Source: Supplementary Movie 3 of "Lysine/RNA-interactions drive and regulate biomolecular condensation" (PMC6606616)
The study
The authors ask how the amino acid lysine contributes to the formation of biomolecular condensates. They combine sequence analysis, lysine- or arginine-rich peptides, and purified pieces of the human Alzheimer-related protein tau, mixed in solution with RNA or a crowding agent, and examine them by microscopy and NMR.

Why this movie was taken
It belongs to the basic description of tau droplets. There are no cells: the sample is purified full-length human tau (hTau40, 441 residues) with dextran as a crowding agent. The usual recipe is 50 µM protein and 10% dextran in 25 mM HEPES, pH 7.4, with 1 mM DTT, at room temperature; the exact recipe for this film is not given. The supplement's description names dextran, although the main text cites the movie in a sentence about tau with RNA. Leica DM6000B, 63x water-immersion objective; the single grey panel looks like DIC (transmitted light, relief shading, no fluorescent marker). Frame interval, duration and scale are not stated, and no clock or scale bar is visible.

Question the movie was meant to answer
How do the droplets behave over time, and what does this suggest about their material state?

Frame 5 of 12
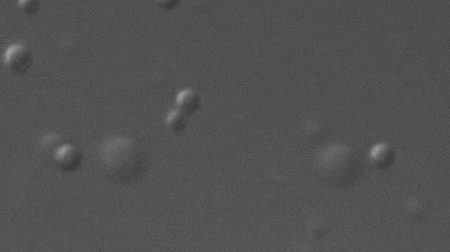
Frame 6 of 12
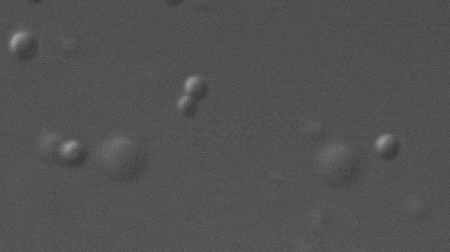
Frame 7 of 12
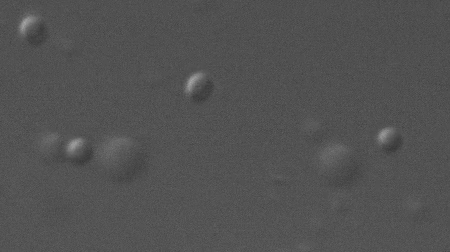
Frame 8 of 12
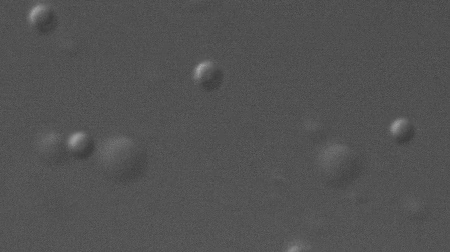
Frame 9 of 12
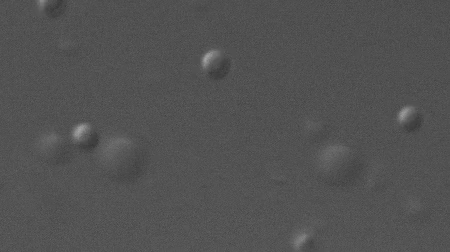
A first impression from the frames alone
Two suspended tau droplets coalesce, and the merged droplet rounds up within two frame intervals. Seen: two outlines with a notch in frame 6, one slightly elongated droplet along the old pair axis in frame 7, and a round droplet from frame 8 that stays round to frame 11. The earlier notes found that its size matches pooled volume. Known: surface tension rounds a merged liquid drop, whereas strongly gelled particles keep a neck. Inference: tau chains in this pair rearrange freely on the scale of one frame interval. It is one event, and neck growth was not caught. It is the answer the film was made for, so its importance is high and its novelty low.

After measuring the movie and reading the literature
Two tau droplets merge and round up quickly
In one film, one pair of drifting droplets of the Alzheimer-related protein tau merged and became round within two frames, as liquid drops do and as the film was made to show.

This report rests on one merger, in one film. A second event, a z-stack, a clock and a scale would be needed for anything wider, and none exists here.

A liquid drop and a gel particle can look alike at rest. When two touch, surface tension pulls liquid drops into one sphere, while a gelled pair keeps a waist. In frame 6 the pair of full-length tau droplets fits two spheres of radius 10.2 and 8.8 pixels, just touching in projection. One frame later there is a single ellipsoid, aspect ratio 1.25, along the old pair axis (118 against 117 degrees). In frames 8-11 the ratio is 1.04-1.11, close to undisturbed droplets in the film at 1.06-1.10. Noisy synthetic spheres reach only 1.04, so the elongation in frame 7 is real.

The merged radius is 12.0-12.3 pixels, against a pooled 12.0-12.2 or 11.6-12.0 after background subtraction. Mean volumes agree within about 11%, though the poorest single fit differs by 24%. The image model leaves residuals above the noise, so this is consistency, not proof.

The main rival is that one droplet slid behind the other. Two overlapping spheres of the old sizes fit worse in three of three frames, but the margin is modest. Droplet tracks show no shared jump between frames 6 and 7, so a splice is unlikely, though even frame spacing is not proved.

Seen, then, is a merger and rounding. Surface tension is inferred from general knowledge. That tau chains rearrange 'freely' is untested: in other condensates fusion time also depends on shear relaxation. Comparing films does not help. The K18/RNA droplet rounds slowly in frames (1.61 to 1.21 over 33), but it looks attached to the glass and has no clock, and the paper's FRAP in RNA finds full-length tau slower than K18.

One detail was not listed. The pair is side by side from frame 1 and turns about 20 degrees before merging. A barrier to merging could cause that, but the fitted centres are up to 1.24 radius sums apart, so the droplets may simply have drifted together without touching. Four overlaps with blurred static droplets gave no merger, probably because of different depths.

The paper states that tau droplets fuse and cites this film, which its supplement calls droplet fusion. The figures opened have no tau fusion series or timing. Other papers report fusion of crowded full-length tau, tau/RNA and K18. The finding is genuine, ordinary and already reported.

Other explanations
1) One droplet slips behind the other: about 4%. For: single focal plane, modest fit difference. Against: worse fit in 3 of 3 frames; both droplets would have to stay hidden together for five frames.
2) One partner leaves focus: about 1%. Against: the survivor grows from R 10.3 to about 12.2 px while a control droplet stays 10.3-10.5 px in frames 1-11.
3) Splice or long gap between frames 6 and 7: about 2%. Against: three tracked droplets continue without a shared jump; frames 1-11 are not repeated. Even spacing cannot be proved.
4) Viscoelastic rather than simple viscous fusion: not a rival to merging, but cannot be separated as mechanism; PMC8514506 shows shear relaxation can govern fusion time.

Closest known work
Nearest: PMC6606616 (source, opened by keyword): the same event, stated as fusion; nothing new is left except the measured shape and size.
PMC7272632 (opened by keyword): full-length tau-GFP droplets under PEG crowding readily fuse. Same protein length; tag and crowder differ.
PMC5500003 (opened by keyword): tau/RNA droplets merge with 'complete and nearly instantaneous loss of any boundary'. Same behaviour; tau fragment with RNA.
PMC5561136 (opened by keyword): K18 droplets fuse in DIC. Fragment differs.
PMC9357037 (opened by keyword): alpha-synuclein/Tau441 fusion in milliseconds; two-protein coacervate.
PMC8514506 (opened by keyword): fusion times of four other condensates, governed by shear relaxation.
PMC11788481 (abstract opening only): simulated kinetic arrest of droplet fusion.

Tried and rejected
Threshold outlines: droplets merged with clutter, so a DIC model was fitted. Comparing rounding speed between films: K18/RNA AR falls from 1.61 (frame 22) to 1.21 (frame 55), control 1.02-1.07; the measure can see slow rounding, but intervals are unknown and that droplet looks wall-attached, so no claim that hTau40 is more fluid; FRAP in RNA gives the opposite order. K3/RNA rounds over roughly 10 frames by eye; its last two frames are near-duplicates. Background subtraction gave smaller pair radii and higher residuals in frames 5-6. Droplet drift as a clock failed: steps vary from droplet to droplet. PMC5881631 was not available.

